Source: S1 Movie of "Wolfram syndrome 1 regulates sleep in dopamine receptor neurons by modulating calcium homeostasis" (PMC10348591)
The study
The authors lower or mutate wfs1, which encodes a protein of the endoplasmic reticulum membrane, in adult fruit flies. They measure sleep and daily activity rhythms, and test whether dopamine signalling and calcium are involved.

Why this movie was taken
It is the wild-type (control) recording, paired with a second movie of a wfs1 RNAi brain. A dissected, living adult brain in saline is filmed on a confocal microscope with a 20X objective. Green is the calcium sensor GCaMP6m (brighter when calcium rises); the related figure concerns neurons expressing the dopamine receptor Dop2R, and the caption does not give the full genotype. After a baseline, 2 mM dopamine is added by pipette; when is not stated. One panel, no clock or scale bar. The methods give 4 Hz within 250 s, which fits 1000 frames.

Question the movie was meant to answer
Does the calcium signal in a control brain change when dopamine is applied, and if so where, when and by how much?

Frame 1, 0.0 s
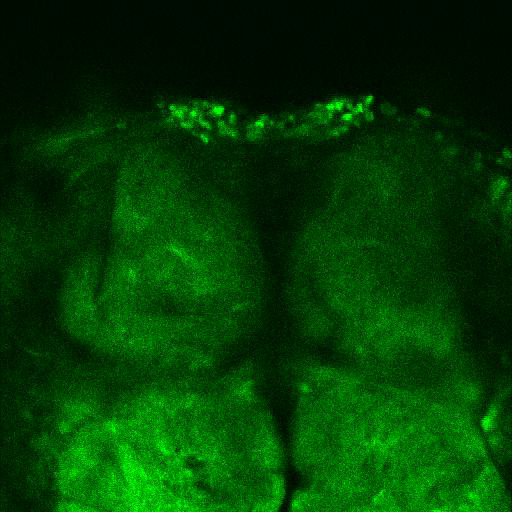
This is a living adult fly brain, probably carrying GCaMP6m in neurons that express Dop2R. As in other insect brains, the cell bodies sit in an outer rind and send their neurites into a synaptic core, the neuropil. Here a crowded cluster of small, bright somata caps the dorsal midline, probably in or near the pars intercerebralis, with a few more along one flank. Below them, diffuse signal fills paired neuropils on either side of a dark midline: a dim upper pair, probably protocerebrum, and a brighter lower pair, perhaps the antennal lobes. A few streaks are probably neurite bundles.

Dop2R is a D2-like receptor. Through Gi/o it typically lowers cAMP and can reduce excitability and calcium entry, although indirect circuit effects could push calcium either way. Wfs1 sits in the ER membrane, where it is linked to calcium handling, so this control brain shows how dopamine acts with Wfs1 intact.

The brain is presumably at baseline, before dopamine. GCaMP brightness reflects sensor amount, packing and depth as well as calcium, so the bright somata are not necessarily the most active cells. Only change within the same cells or neuropil can reveal a response.

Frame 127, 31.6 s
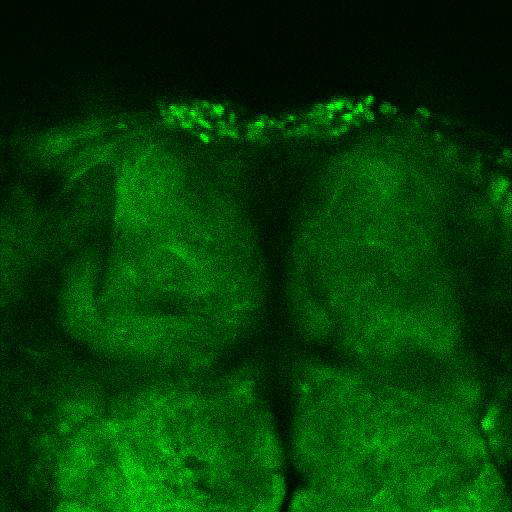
The dorsal brain slowly gains GCaMP signal on both sides, without an abrupt step. The upper neuropil brightens by roughly a third in each hemisphere: steadily from about 8 s on one side, and mostly in the second half of the interval in a straight-edged column beneath the midline somata on the other. Most midline somata brighten modestly too, so cell bodies and upper neuropil change together. The lower pair, perhaps the antennal lobes, dims by about a tenth, nearly all within the first 15 s, which bleaching or settling after illumination begins would explain.

The bent heel and horizontal band below the column barely change. They probably belong to the mushroom body lobes, whose Kenyon cells are known from other work to use Dop2R; similar paired shapes appear in the companion wfs1 knockdown brain. The column has no clear match there and could be vertical lobe or superior protocerebrum.

A widespread dorsal calcium rise is possible. But neurite bundles beside the column and flank somata come into view, and the dim cortex also brightens, so a slow change in depth or scattered light fits at least as well. Nothing yet marks dopamine's arrival.

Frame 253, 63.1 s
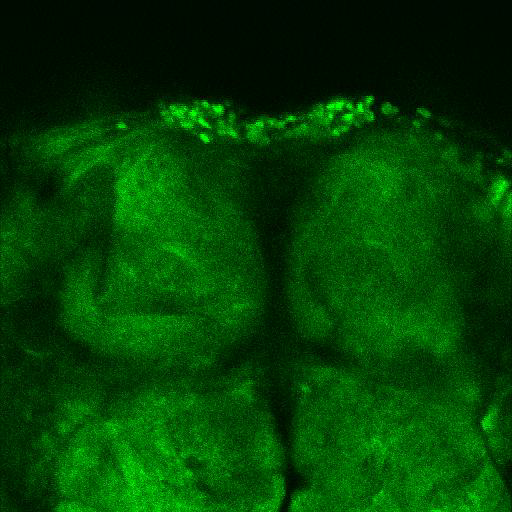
GCaMP signal keeps building across the dorsal brain, gradually and without a step. Upper neuropil gains about a fifth on both sides, the bent heel and horizontal band gain slightly less, and nearly all the midline somata brighten, typically by about a fifth. The lower neuropils stay almost level, so the change is shared but regional.

Small dark profiles become distinct inside the column, perhaps unlabelled processes, glia or tracheae. They would stand out as the neurites around them brighten, so their appearance does not by itself show that the depth has changed. The horizontal band gains a crisper upper edge, and neurite bundles beside the column separate into clearer strands, while the tissue hardly moves sideways.

A calcium rise in many dorsal neurons could explain this, whether spontaneous or from dopamine reaching the dorsal surface first. A slow focal change that favours the dorsal side would look similar, particularly as the dim tissue around the midline brightens too. With no known time of dopamine addition, neither can be excluded.

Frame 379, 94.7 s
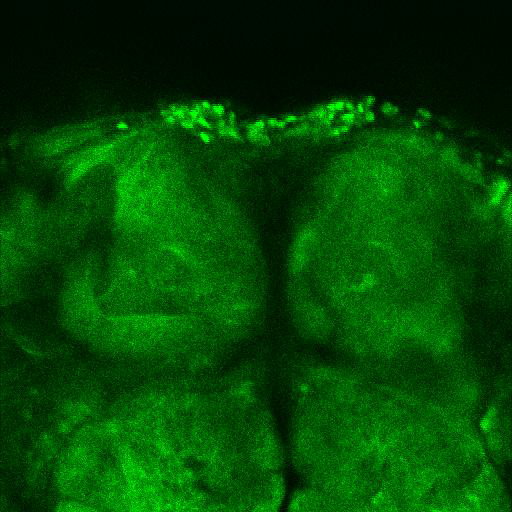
The two hemispheres now diverge. In the dorsal neuropil opposite the well-defined column, two small regions gain GCaMP signal far faster than their surroundings. A compact, branched patch deep in this neuropil emerges from about 70 s and is clear by 84 s. A second, along the edge facing the midline, brightens mainly in the last 10 s. Each gains about half or more over the interval, against about a tenth in the tissue above. Their staggered onset could reflect calcium rising in separate groups of neurites or axon terminals.

Dopamine from the bath should eventually reach both sides, though perhaps unevenly, and no matching patches appear opposite. The neighbouring arc and streak keep their shape and place as the patches brighten, which favours calcium over tissue sliding through focus. However, the lower neuropil beneath shifts slightly between about 75 and 92 s, perhaps from drift or from the fluid being disturbed, so a change in depth cannot be excluded.

The midline somata also continue to brighten together, typically by about 15%, while the lower neuropils stay nearly level. The slow dorsal change therefore persists beneath these sharper local ones.

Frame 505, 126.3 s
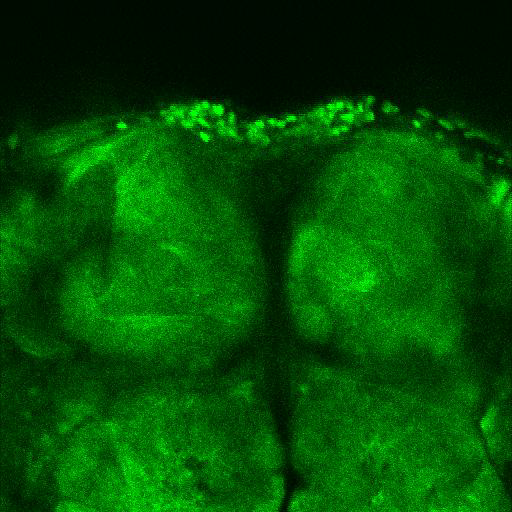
One dorsal neuropil now shows the most calcium-like change so far. Its two patches keep brightening, and from about 110 s GCaMP signal rises fast in the tissue between them, clearly by 116 to 121 s. The patches merge into a rounded domain beside the midline, probably the medial part of a mushroom body lobe. Its edge away from the midline is fixed as soon as it appears, and nearby streaks do not move. The small round lobule below gains about a third, while tissue above changes little.

A rise over roughly 10 s that fills a bounded compartment in place could mean calcium entering many neurites together, or being released from their ER. If dopamine has arrived, this need not be Dop2R acting directly: Kenyon cells also carry Dop1R2, which couples to Gs and to Gq, the calcium-linked pathway (PMC12240586).

A tilted plane moving into the lobe should also shift its outline, so drift is less likely here, though not excluded. Opposite, only a small spot near the midline and the heel begin to gain, and the dark strip above the horizontal band fills in. The midline somata level off and the lower neuropils stay steady.

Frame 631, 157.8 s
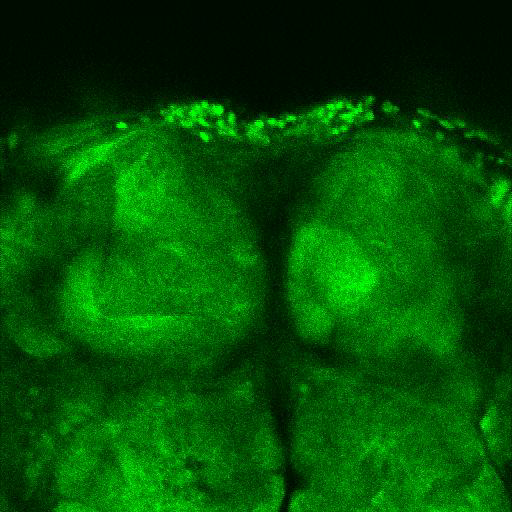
GCaMP signal rises in probable mushroom body lobes of both hemispheres, more than in the tissue around them. Beside the midline, the rounded domain slows after its first jump, then climbs again from about 142 s, mainly in its core, while the rim facing the midline stays nearly level. The small round lobule below gains about a fifth. Two phases within a fixed outline could mean a first group of axons being followed by a second, or entry followed by slower ER release; the frames cannot separate these.

Opposite, the bent heel strengthens from about 125 s, fastest near 145 s, and gains about 30%. A small spot near the midline gains as much, and the horizontal band about a tenth. The column barely changes.

Calcium building in Kenyon cell axons, perhaps as dopamine reaches the tissue slowly, would fit, though nothing marks its arrival. The heel's rise is less secure: the dark cleft beside the column brightens with it and a faint glow appears just outside the brain, so light from structures out of focus probably contributes. The midline somata and lower neuropils stay level, so the rise is local rather than brain-wide.

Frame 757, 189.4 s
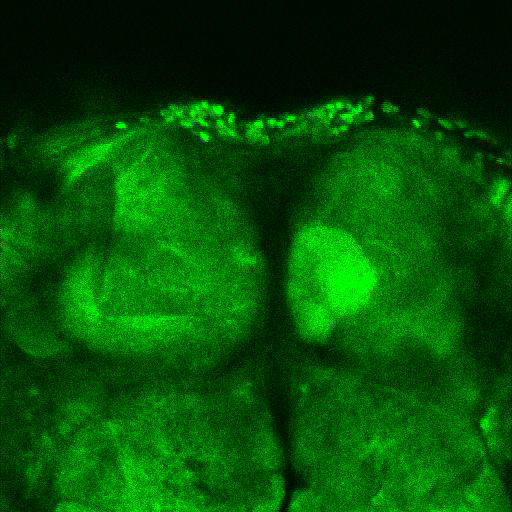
Calcium is probably still building in the rounded domain beside the midline, now the brain's dominant signal. GCaMP brightens through its core and the small lobule below by roughly 30%, without a step, while the rim facing the midline gains only about a tenth. The side away from the midline is brightest, and by 189 s part of it has reached the display limit. These differences suggest distinct lobe compartments or axon groups rather than one uniform structure.

The domain's outline and neighbouring streaks stay fixed as it brightens, which favours calcium over a lobe sliding into focus. A rise sustained this long could reflect prolonged entry or ER release, perhaps through other dopamine receptors or circuit disinhibition, since direct Dop2R inhibition would more simply lower calcium.

The opposite hemisphere joins in more weakly. GCaMP signal spreads from the small midline spot into a band of the medial neuropil, the spot gaining about a fifth and the band rather less. This is roughly the mirror position, so it may be the partner lobe. The heel peaks near 170 s and levels off, and the column is flat. The midline somata begin to dim together while the lower neuropils stay steady, so different neurons are now changing in opposite directions.

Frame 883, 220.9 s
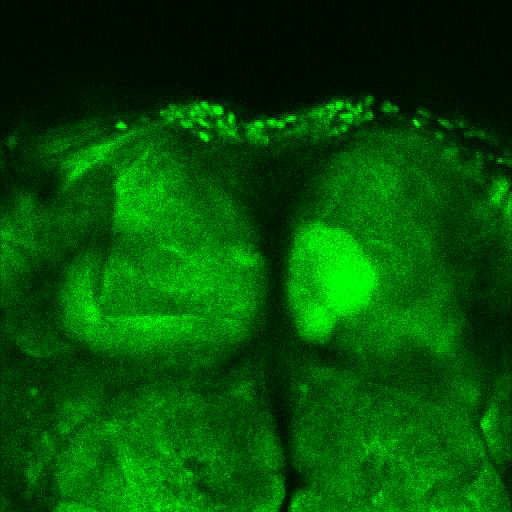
The rounded domain beside the midline keeps gaining GCaMP signal, but more slowly. Its middle and the small lobule rise by about a tenth, while more than half of the side away from the midline is now at the display limit, hiding any further rise. The outline barely moves, so calcium may be remaining high in one set of neurites rather than spreading into neighbouring tissue.

The opposite medial neuropil continues its fainter rise, by just over a tenth. The band between the inner streak and the midline spot takes on an upper boundary from about 205 s, at roughly the mirror position of the domain, and gains contrast there without that boundary shifting. This could be the partner lobe responding later and less, if dopamine penetrates unevenly or the two sides are cut at different depths.

Meanwhile the heel, the dark cleft beside the column and the dark strip above the horizontal band all dim, so the stray light that accompanied the heel's rise is probably receding. Nearly all midline somata dim as well, by about 8%, as does the dorsal rim. Bleaching, falling calcium or a focal change could do this. The lower neuropils stay level, and nothing marks dopamine's arrival.

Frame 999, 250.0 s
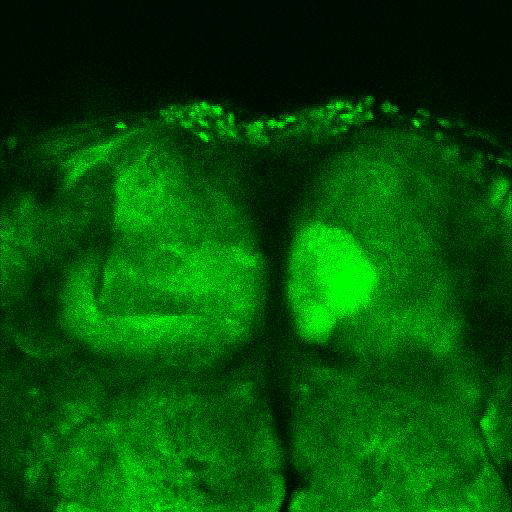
Calcium is probably still rising, but slowing, in the band-like part of the dorsal neuropil opposite the bright domain. GCaMP signal gains only about 6% there, enough to give the band a firm upper border by about 245 s, while the strip between it and the horizontal band darkens. This supports the idea of a partner lobe, though it is far fainter and wider than the rounded domain. Two stacked bands also reach toward the midline in the companion knockdown brain, so the position suits the mushroom body medial lobes. The domain holds its outline and has plateaued, as far as saturation lets us judge, while its small lobule fills in slightly.

The rest of the dorsal brain moves the other way. Nearly all midline somata dim, typically by about 9%, and the heel and dorsal rim dim too, while the lower neuropils stay level. Loss of calcium, bleaching or a slow focal change could explain this, but none would brighten the lobes at the same time unless it acted very locally.

The recording therefore ends with a slow, lopsided increase, strongest in one probable mushroom body lobe. It is compatible with a dopamine response, but without the addition time or a depth reference, it cannot be tied to dopamine or fully separated from drift.

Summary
Neurons carrying GCaMP6m, probably Dop2R-expressing, include somata capping the dorsal midline and fibres filling paired neuropils. Calcium in these fibres reflects entry and ER release balanced against removal. Dop2R typically lowers excitability, but other dopamine receptors or circuit disinhibition could raise calcium.

Two changes overlap. First, the dorsal neuropil and midline somata of both hemispheres brighten slowly from about 10 s; the somata typically gain 60%, plateau between about 95 and 145 s, then dim together. Second, from about 70 s a patch emerges in one dorsal neuropil, followed by one beside the midline. From about 110 s they merge into a rounded domain, probably mushroom body lobe, which pauses near 130 s, climbs again, dominates by 189 s and plateaus by about 235 s as far as saturation shows. Opposite, the heel rises from 125 s, peaks near 170 s and fades, while a fainter medial band grows from about 150 s. The lower neuropils dim by a tenth in the first 15 s, then stay nearly level. Times assume the nominal frame rate.

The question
Partly. GCaMP signal rises strongly in one domain beside the midline: compare 63.1 s with 126.3, 189.4 and 250.0 s. Its unsaturated parts reach about three times their level at 10 to 30 s; its brightest part is clipped, so three-fold is a minimum there. The opposite band nearly doubles by 250.0 s. The outline and neighbouring streaks stay fixed while the domain fills in, which favours calcium over drift, although depth was not recorded. In the paired wfs1 knockdown movie, the lobes recover by only about a fifth after an early dip, with no such domain; this is one brain each, at different planes. The movie cannot attribute the rise to dopamine: the addition time is unknown and there is no vehicle control.

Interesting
1. The two hemispheres respond unequally, the opposite band starting some 40 s after the domain fills in. Dopamine may penetrate unevenly, the sides may differ in physiology, or the imaging plane may be tilted. I favour tilt or penetration, with low confidence. Volumetric imaging with a calcium-insensitive red marker and a dye in the dopamine solution would separate these.

2. The domain fills in steps: a deep patch, then the rim facing the midline, then the interior, then a second rise that mostly spares the rim. Distinct axon groups or lobe compartments may differ in receptors or calcium handling. Confidence is moderate that the subregions exist, low for the cause. Subtype-specific GCaMP, with individual dopamine receptors blocked or ER release inhibited, would test it.

3. Midline somata rise early and then dim while the lobe is still climbing. Dopamine may act first on superficial cells and later on deep axons, or the dorsal change may be a slow focal shift, since the dim cortex brightens too. I am unsure which. A vehicle control with a red reference, and tetrodotoxin to block spikes, would help.

